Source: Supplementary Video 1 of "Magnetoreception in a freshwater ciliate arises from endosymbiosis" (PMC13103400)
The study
The authors collect sediment from French freshwater sites, use magnets to concentrate microorganisms that respond to magnetic fields, and study a single-celled protist found among them with light, electron and X-ray microscopy and genomics, asking whether and how it responds to magnetic fields.

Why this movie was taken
It is part of the first description of the living organisms. A magnetically concentrated, wild sample from the Dordogne River is placed in a hanging drop and filmed by light microscopy at the drop's edge, without stain or fluorescent marker. The sample holds many bacteria as well as the protists, which are rod-shaped and about 27 µm long by 11 µm wide. The south pole of a magnet is placed close to the filmed edge; at the twelfth second the polarity of the magnet is reversed. Single greyscale panel, scale bar 100 µm. No clock is printed and the frame interval is not stated; about 396 of the 825 frames are distinct.

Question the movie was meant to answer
How are the microorganisms distributed and how do they move near the magnet, and does reversing its polarity change this?

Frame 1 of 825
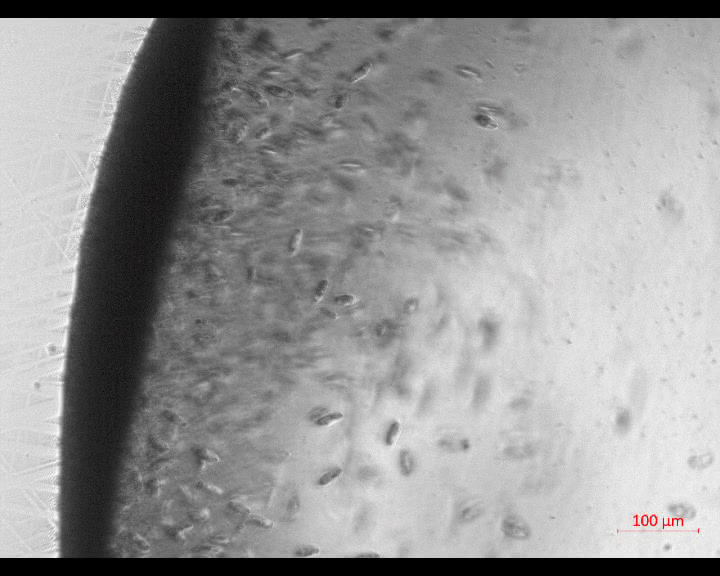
This hanging drop holds a community of swimming microorganisms enriched by their response to magnets. Most will be magnetotactic bacteria; in known species, chains of magnetic crystals (magnetosomes) turn the cell passively like a compass needle, while flagella supply the thrust. Cells from the Northern Hemisphere are typically north-seeking, so in a hanging drop they gather at the edge facing a magnet's south pole (PMC13154873), the pole now beside this edge. In sediment, that bias is thought to guide them down toward low-oxygen layers.

Among them are the rod-shaped protists, far larger than the bacteria. The reversal will ask whether they, too, have a preferred swimming direction, which would require a magnetic moment of their own, from crystals they make, ingest or carry in partner bacteria.

At present the community is concentrated against the meniscus. The dark rim there is far thicker than the bright line of the meniscus itself, so it is probably a packed mass of bacteria, although refraction may add to it. Protists crowd beside this rim, many of them blurred, with fewer scattered in the interior; the soft greyness around them need not be bacteria, because the drop's sloping edge also shades the light. Axes vary, but clearly more protists lie across the meniscus than along it. This polarised distribution fits accumulation at the south pole, but one frame cannot exclude attraction to oxygen at the air interface, grazing on the bacteria, or transport by bacteria-driven flow.

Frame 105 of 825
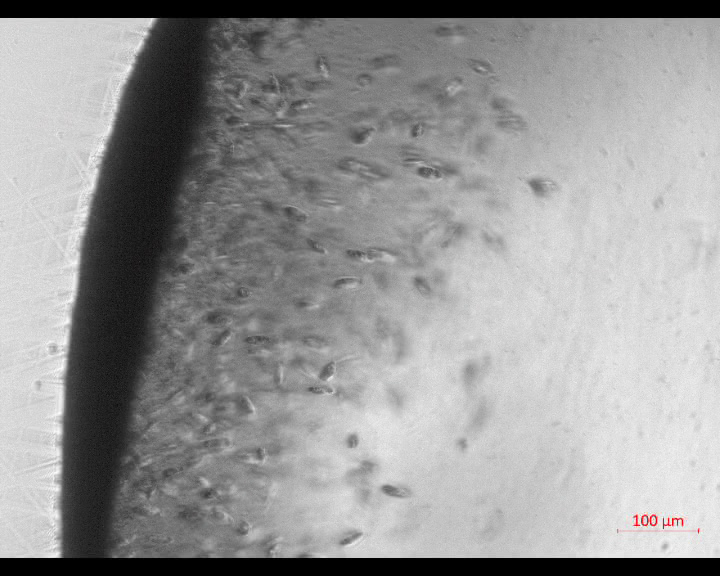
The protists keep returning to the south-pole side, so the open water thins while the band along the meniscus stays crowded. Beyond the crowd, movements toward the meniscus outnumber movements away by more than two to one and are about twice as fast (roughly 2.8 against 1.3 µm per frame). That asymmetry is what a magnetically biased population would show, although directed swimming toward oxygen would look similar.

The protists are not trapped at the edge. One swims about 210 µm into the interior, foreshortens as it turns, then swims roughly 250 µm back with its axis across the meniscus. Neighbours travel in opposite directions at the same time, so a single current does not carry them. Most axes lie roughly across the meniscus while others are oblique or nearly parallel to it, as expected if magnetic torque guides active swimmers without locking every cell in line.

Many of the band's dark smudges are protist-sized, so the crowd is deeper than the sharply focused cells suggest. No shared turn is visible yet.

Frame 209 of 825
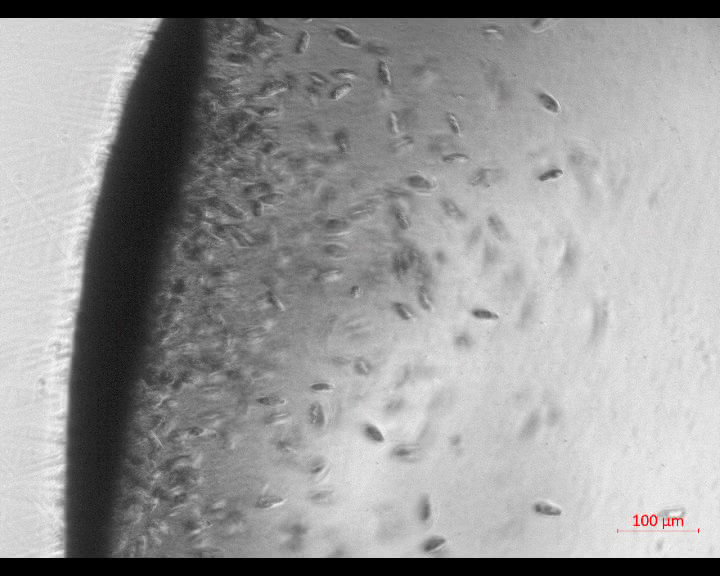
Individual protists make out-and-back excursions from the crowd, so accumulation here is a two-way exchange rather than one-way trapping. One swims about 270 µm from the crowd, lies nearly parallel to the meniscus at its farthest point, swings round and swims about 250 µm back. The interior stays sparse at first, then gains sharp and blurred protists as several such excursions overlap, while a dense crowd persists against the meniscus.

Neighbours travel outward and back at the same moments, and a small fixed speck among them stays put, so self-propelled turning explains the spread better than circulating flow. The return runs remain more frequent than the outward ones, which keeps the population at the magnet. What makes a cell leave and then turn is not shown: spontaneous reorientation, crowding or avoidance of oxygen-rich water at the interface are all possible.

The turns are scattered in time, with no shared U-turn such as a sudden polarity reversal might trigger. Because frame timing is unknown, I cannot place the reversal by frame number.

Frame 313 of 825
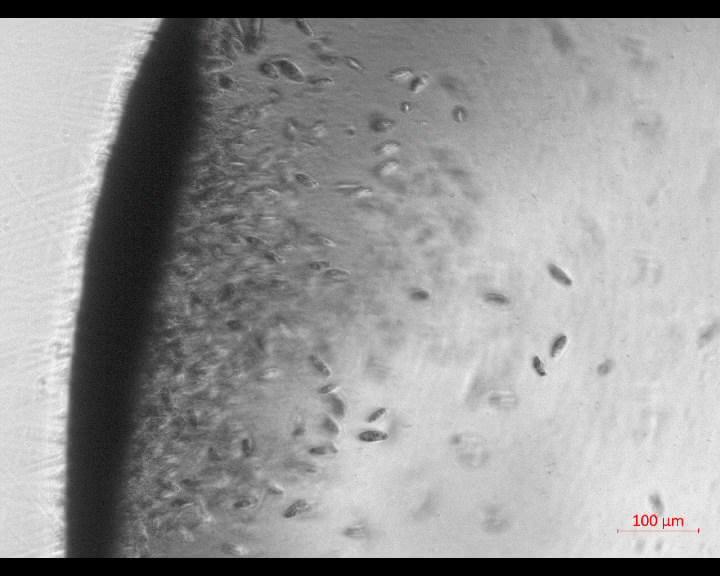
The protists remain concentrated on the magnet side because cells that leave keep turning back. One slows as it moves out, lies nearly parallel to the meniscus at its farthest point, swings round and heads back toward the crowd. Movements toward the meniscus still outnumber those away, and beyond the crowd they are faster. The number of cells in the interior therefore waxes and wanes without growing into an exodus, and the crowd loosens from coarse clumps into a more even band, partly perhaps by movement in depth.

Magnetic bias on otherwise free swimming could produce this retention, though an oxygen preference could do so too. Many cells in the band lie roughly across the meniscus, whereas those turning point in other directions, so alignment is real but loose.

The turns are not synchronised and there is no mass departure, so I see no reversal response yet. The coming and going therefore serves as a baseline: a convincing response must be faster and more coordinated than this.

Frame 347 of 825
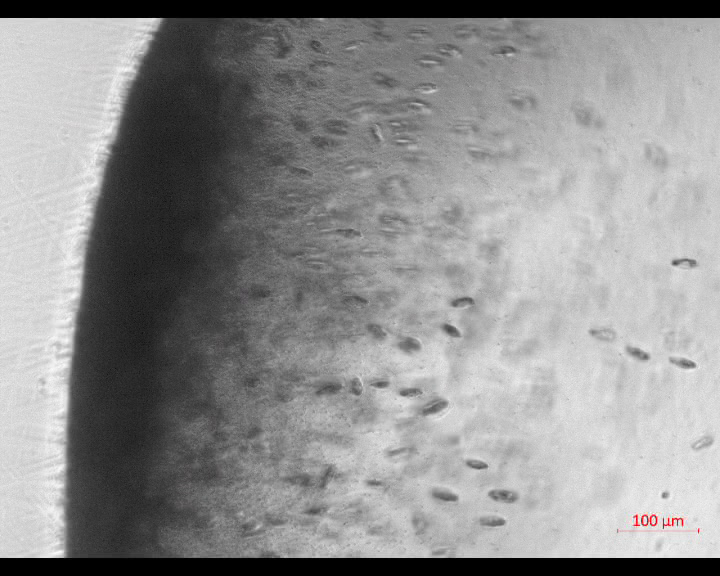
This is the coordinated response I was waiting for, and the magnet's reversal very probably triggered it. The protists first turn, many passing through oblique or edge-parallel orientations, then most settle roughly perpendicular to the meniscus and move away from it. The outermost identifiable group travels inward about 150 µm, and other protists follow as the crowd beside the meniscus thins. Turning before departure fits a magnetic torque rotating each cell while its own motility carries it along the new heading, implying that the protists have a net magnetic moment and a preferred swimming direction. The earlier impression of only loose alignment therefore understated the magnetic steering.

Behind them, a dark, billowing front spreads from the rim, with fine grains filling the water between protists. This is probably a dense bacterial population, previously packed at the edge, also leaving. Flow driven by these bacteria could help carry the protists, but oxygen preference poorly explains so sudden and shared a departure.

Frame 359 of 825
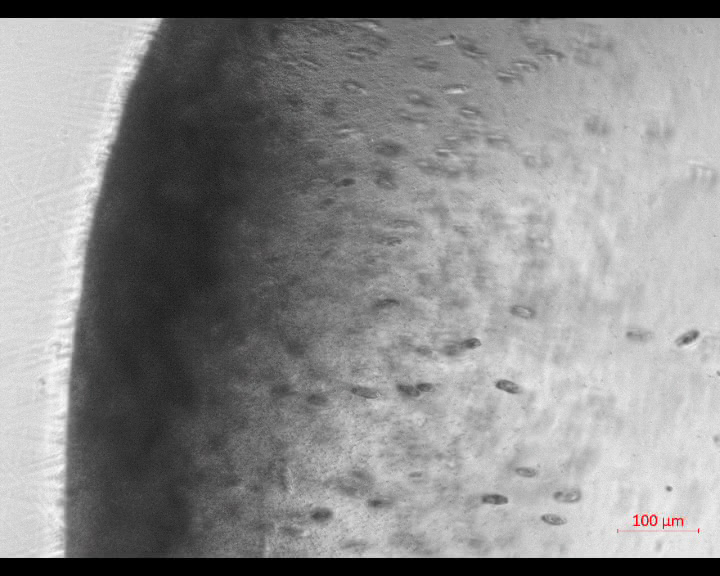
The protists continue their outward swim, and this interval separates their own motility from flow. Several of the leading cells cover about 60 to 90 µm away from the meniscus, while a small speck among them, probably debris, shifts only about 10 µm. At least in that part of the drop, moving water cannot explain much of their travel.

The protists also keep individual speeds. Some advance only 20 to 30 µm, so a faster cell catches up with a slower one. One protist, initially nearly parallel to the meniscus, turns and heads back toward it, so the directional bias is strong but not absolute. Several leaders swing their long axes to either side of their path while still progressing, probably a wobble of helical swimming around a heading held by the field.

Behind them, the dark front advances a further 40 to 50 µm, with fine grains spreading ahead. This supports a delayed departure of densely packed bacteria, although bacteria-driven flow could contribute nearer the rim.

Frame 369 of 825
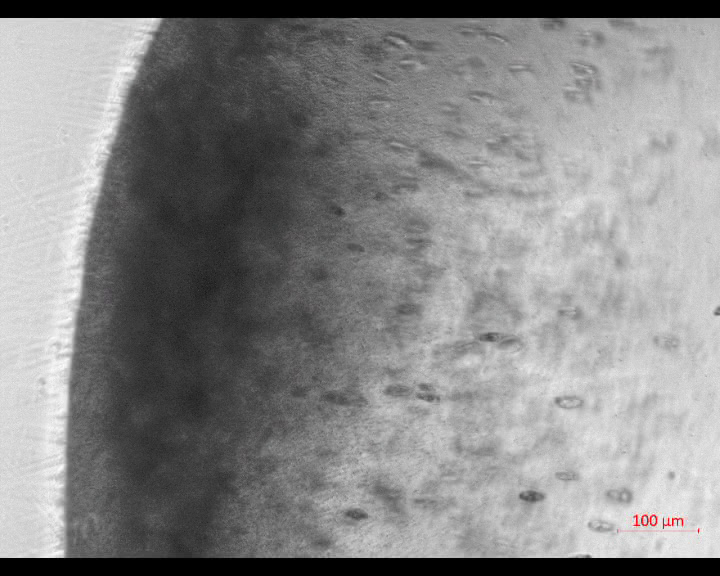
The dense population at the edge is now leaving as a mass, rather than merely spreading from it. The dark band's inner front moves unevenly further into the drop, typically about 40 µm and in places more than 80 µm, while its rear pulls roughly 15 to 30 µm away from the meniscus, leaving a paler, grainy strip. That clearance confirms that much of the dark rim was crowded cells. Simple dispersal would not clear the rear so readily; this fits magnetotactic bacteria swimming along the reversed field, although bulk flow could help carry them. Cells remaining in the strip may be slower or less magnetic.

Ahead of them, most trackable protists hold courses roughly perpendicular to the meniscus and advance about 40 to 75 µm. The nearby speck moves only about 17 µm, mainly parallel to the edge, again favouring their own propulsion. One protist almost stalls while its follower draws level, so shared steering does not impose a common speed.

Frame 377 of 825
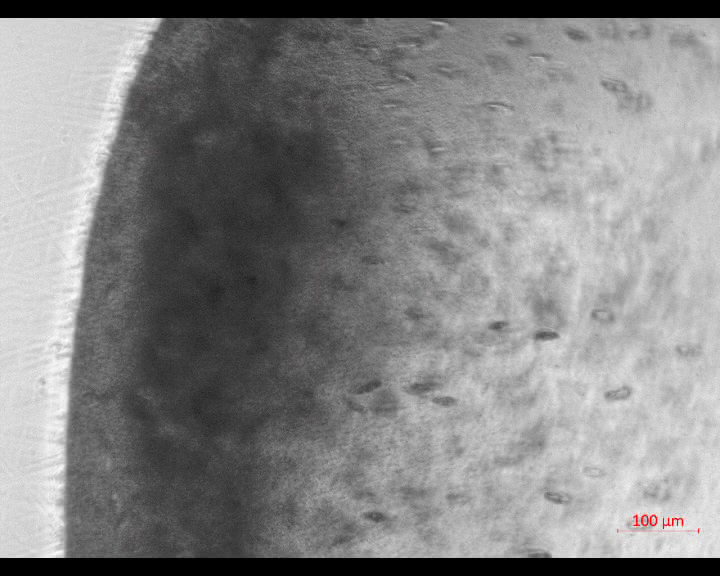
The dense population, probably mostly bacteria, keeps moving away from the magnet as a coherent band: its front advances roughly 40 µm and its rear about 20 to 40 µm, so the pale strip beside the meniscus widens. Similar movement at both borders fits many cells sharing a heading, rather than spreading randomly. Billows along its rear suggest that this crowd also stirs the water.

Ahead of it, the protists still swim inward, but unevenly. Several outer cells advance about 40 to 60 µm, while most trackable cells close to the band gain only about 5 to 25 µm. Crowding or opposing local flow may slow them, or faster swimmers may simply have reached the front. In the pair that had drawn level, one cell pulls about 48 µm ahead while the other gains only 11 µm. That independence favours self-propulsion. Near the band, however, one protist drifts mainly along the edge, so flow may contribute there; the speck used for comparison is no longer visible.

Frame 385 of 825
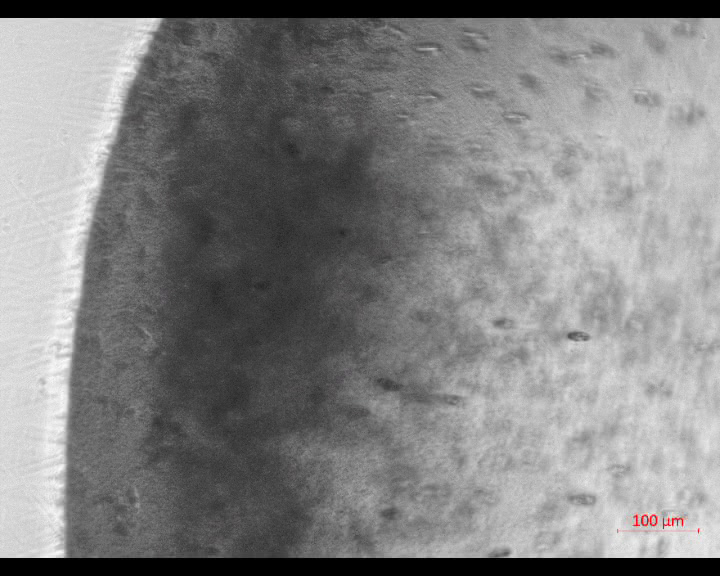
The dense population keeps advancing into the drop and is now catching up with the slower protists. Its inner front moves about 40 to 70 µm, unevenly and with protruding lobes, while its rear advances about 30 µm, so the band broadens. Probably its bacteria share a heading but differ in speed.

Several dark bodies, protists or clumps, barely advance as the front sweeps over one of them, and two others deep in the band shift only about 10 µm or less. Unless they lie at another depth, this argues against a single bulk flow carrying everything, and favours bacteria swimming past them.

Ahead of the front, protists still progress unequally: one leader gains about 40 µm while its neighbour nearly stalls at 4 µm, and cells nearer the band gain roughly 10 to 25 µm. One of these swings its axis from one side of its course to the other while still advancing, consistent with the helical wobble suggested earlier.

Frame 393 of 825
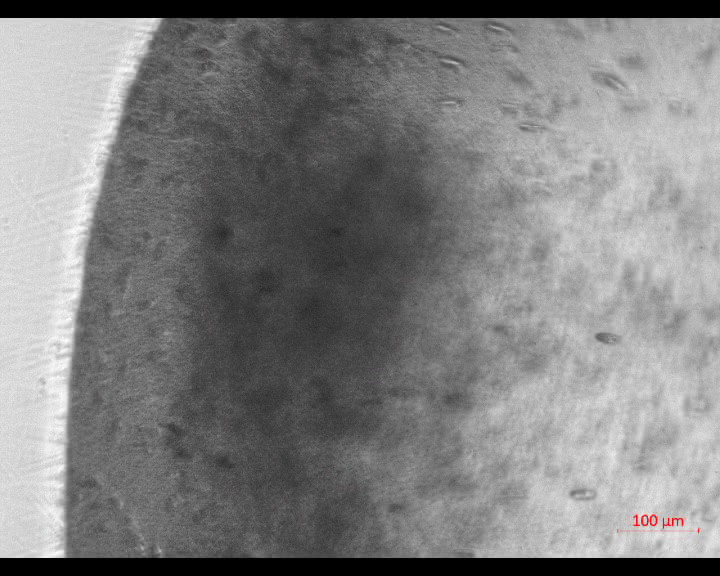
The band, probably mostly bacteria, is spreading out along its direction of travel while still leaving the magnet: its front advances roughly 70 µm but its rear only about 30 to 40 µm. That fits cells steered along a common heading but swimming at different speeds.

Swimming, more than bulk flow, probably drives this. A small dark body already inside the band stays nearly fixed, even shifting about 7 µm back toward the meniscus, as the front moves well beyond it. Another body advances about 20 µm, so local stirring remains possible.

The protists are falling behind as a group. One advances about 37 µm, but several ahead of the front gain less than 10 µm, including one still pointing across the meniscus: alignment alone does not ensure progress. Where the meniscus curves, several cells advance about 25 to 40 µm on oblique courses, roughly perpendicular to the local edge. They may be following curved field lines, although flow could also deflect them.

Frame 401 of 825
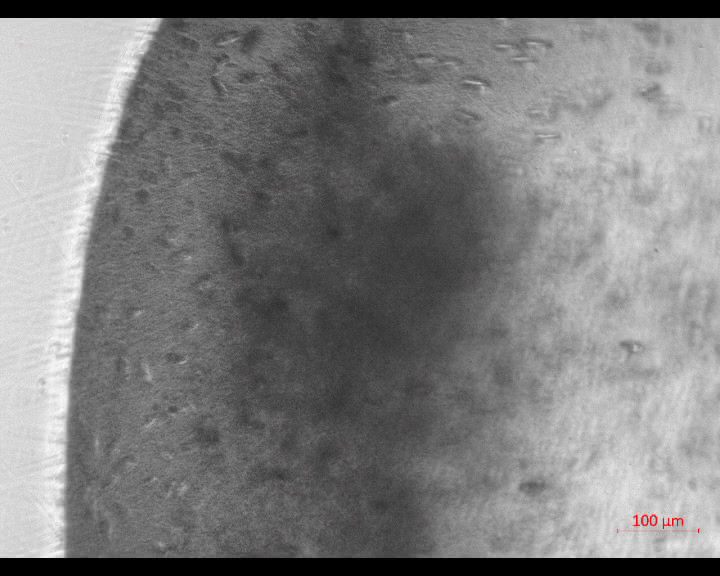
The dense population, probably mostly bacteria, keeps leaving the magnet and is uncovering protists behind it. The band's front advances about 70 µm and its indistinct rear roughly 50 µm, while the small body noted earlier still shifts only about 5 µm toward the meniscus, again favouring swimming over wholesale flow.

In the widening strip, many protist-sized cells become distinct, several oblique or nearly parallel to the meniscus. They were probably hidden by the crowd or out of focus. They may be weakly magnetic or reoriented by bacterial stirring, so I should not have treated that strip mainly as lagging bacteria.

Ahead of the band, responses also differ. Near the curved edge, several protists gain about 20 to 50 µm, so the recent slowing was not general. Another, farther along the edge, appears to travel about 60 µm back toward the magnet. If it is the same cell throughout, it swims against the majority, by reversal, opposite polarity or weak magnetic control.

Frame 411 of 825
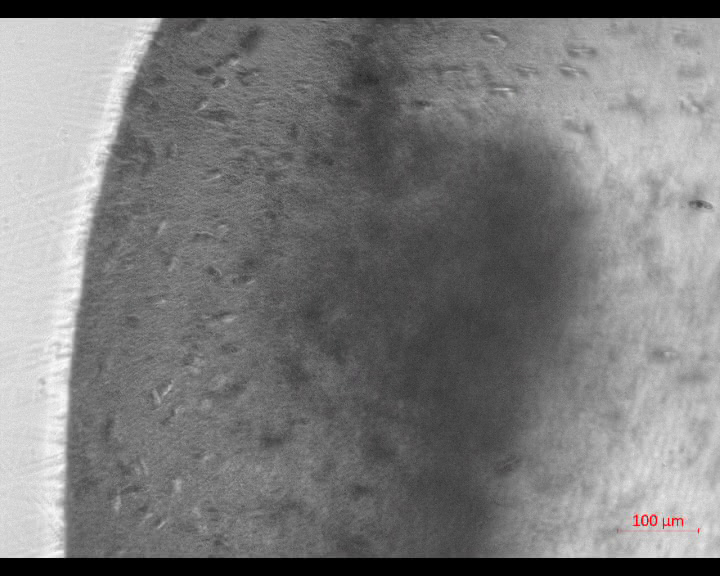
The dense population, probably mostly bacteria, keeps swimming away from the magnet while water ahead of it may be flowing the other way. Its front advances roughly 100 µm, yet a small speck directly in its path travels steadily about 55 µm back toward the meniscus. If passive, that speck reveals a local return flow, as expected when a massed swim displaces water in a confined drop, though it could be a small swimmer.

Two protists also move back, one about 20 µm with its axis across the meniscus, the other about 30 µm while shifting along the edge as the front reaches it. Flow could therefore also explain the backward protist I read earlier as reversed or opposite in polarity.

Another protist nearby gains a steady 40 µm inward, and several near the curved edge gain about 35 to 60 µm, favouring self-propulsion. Behind the band, the clearing strip reveals more protists in mixed orientations, so not all have followed the majority.

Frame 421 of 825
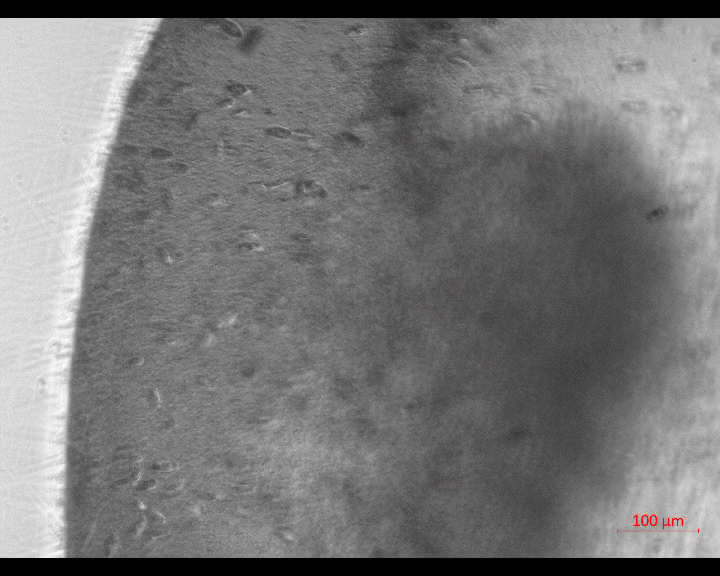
The dense population, probably mostly bacteria, is pushing into the drop as a rounded plume, which suggests that its collective swimming is stirring the water as well as carrying cells along the reversed field. Its front advances about 100 µm at the main lobe and nearer 150 µm where it had lagged, while its rear thins.

Protists around the plume are displaced differently. A dark one ahead slides steadily about 50 µm toward the meniscus, tilting from perpendicular to oblique until the front reaches it. A paler neighbour gains roughly 30 µm inward before fading from view. Local return flow could carry and rotate the first, though active backward swimming is not excluded. Another dark body gains only about 15 µm inward as the front sweeps past, but shifts about 40 µm along the edge, consistent with sideways circulation.

Behind the plume, many protists near the curved edge now lie roughly across the meniscus, while others farther along remain mixed. The former may be late followers, newly free of crowding.

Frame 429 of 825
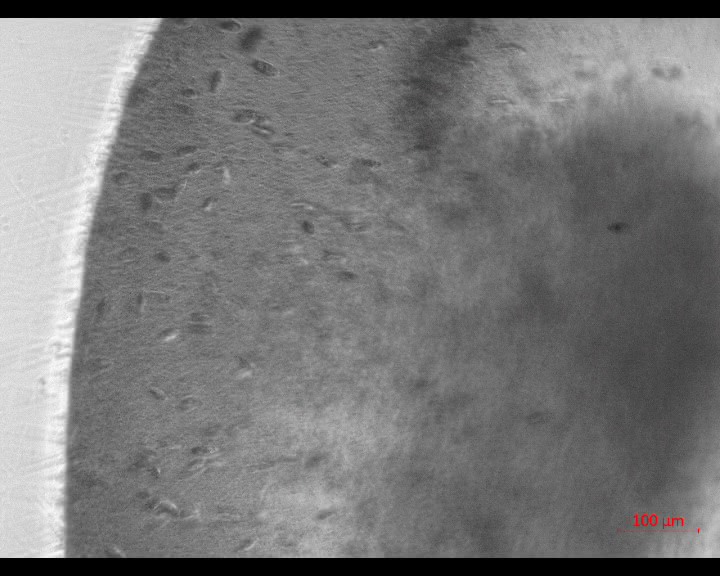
The dense population, probably mostly bacteria, keeps swimming away from the magnet, and its densest part has begun to leave the filmed area. The plume's core shifts inward by roughly 100 µm, leaving thinner haze behind it, while a separate strand nearer the curved edge advances only about 40 µm.

The dark protist-sized body overtaken by the front keeps moving about 50 µm toward the meniscus inside the plume. My earlier suggestion that return flow ahead of the plume carried it is therefore incomplete: it has also straightened from oblique to nearly perpendicular to the edge, which fits backward swimming or opposite polarity, although counterflow at its depth remains possible. Another body in the plume drifts about 20 µm inward and as far along the edge, so no single current carries both.

Near the curved edge, some protists appear to advance about 35 to 70 µm on oblique inward courses, while a blurred neighbour stays nearly fixed. Others beside the meniscus remain in mixed orientations, several almost parallel to it, so late following is far from universal.

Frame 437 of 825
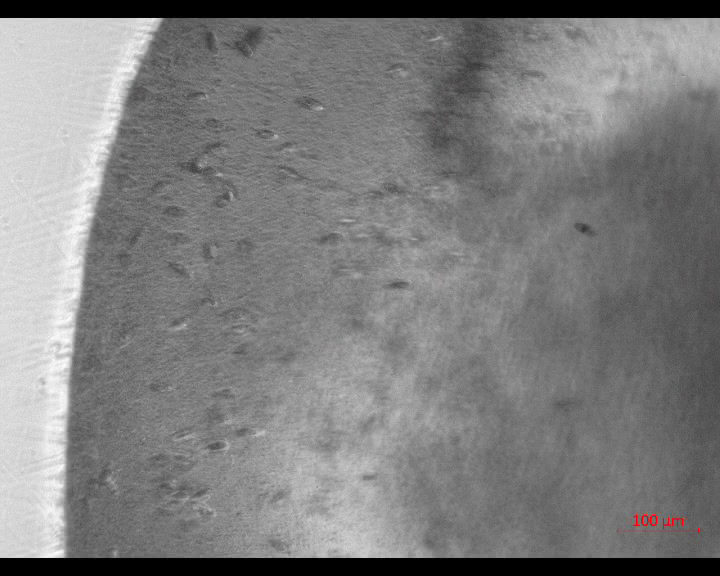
Late-departing protists now swim away from the magnet through water the dense population has largely vacated. Near the curved edge, one advances steadily about 75 µm on an oblique inward course, while two neighbours gain roughly 60 and 30 µm. Farther along, a dark protist keeps its axis across the meniscus and gains about 65 µm; another turns toward the same orientation and gains about 30 µm. Shared heading with unequal speeds fits magnetic steering of individual swimmers.

Exceptions persist: one protist, lying nearly parallel to the meniscus, travels about 50 µm along it, beside a blurred body that stays nearly fixed.

Most of the plume's core, probably bacterial, has left view. In its wake, the contrary dark body moves another 40 µm toward the meniscus while a blurred one moves about 40 µm inward. The contrary body has tilted again, so its earlier straightening was probably part of a wobble and says little about polarity; backward swimming remains plausible, but counterflow at its depth is not excluded.

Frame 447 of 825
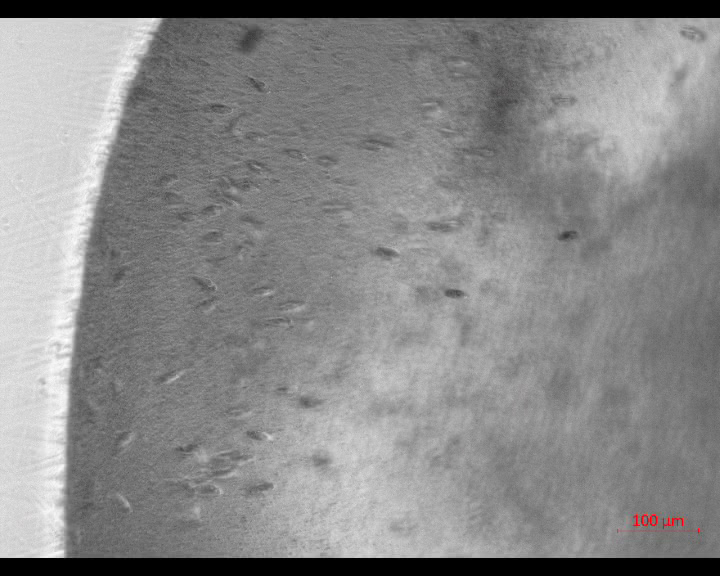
Late following is becoming more general: many protists now leave the magnet side in a loose stream, and the water beside the meniscus is emptying. A leading cell, axis across the meniscus, gains about 70 µm, and another just behind it does the same. Near the curved edge, two more gain roughly 95 and 45 µm on oblique courses close to the local perpendicular, again fitting individual propulsion along shared magnetic headings. My earlier judgement that many were not following probably caught some before they turned.

Exceptions persist. One protist separates from a nearly fixed dark body, probably debris, and travels about 40 µm largely along the edge; the fixed body argues against strong flow there. The contrary dark cell moves only about 20 µm toward the meniscus, almost stalling at the end as its tilt switches sides. Its wobble fits a living swimmer, but fading counterflow could also explain the slowing. The remaining bacterial strand, meanwhile, drifts about 45 µm inward, slower than the fastest protists.

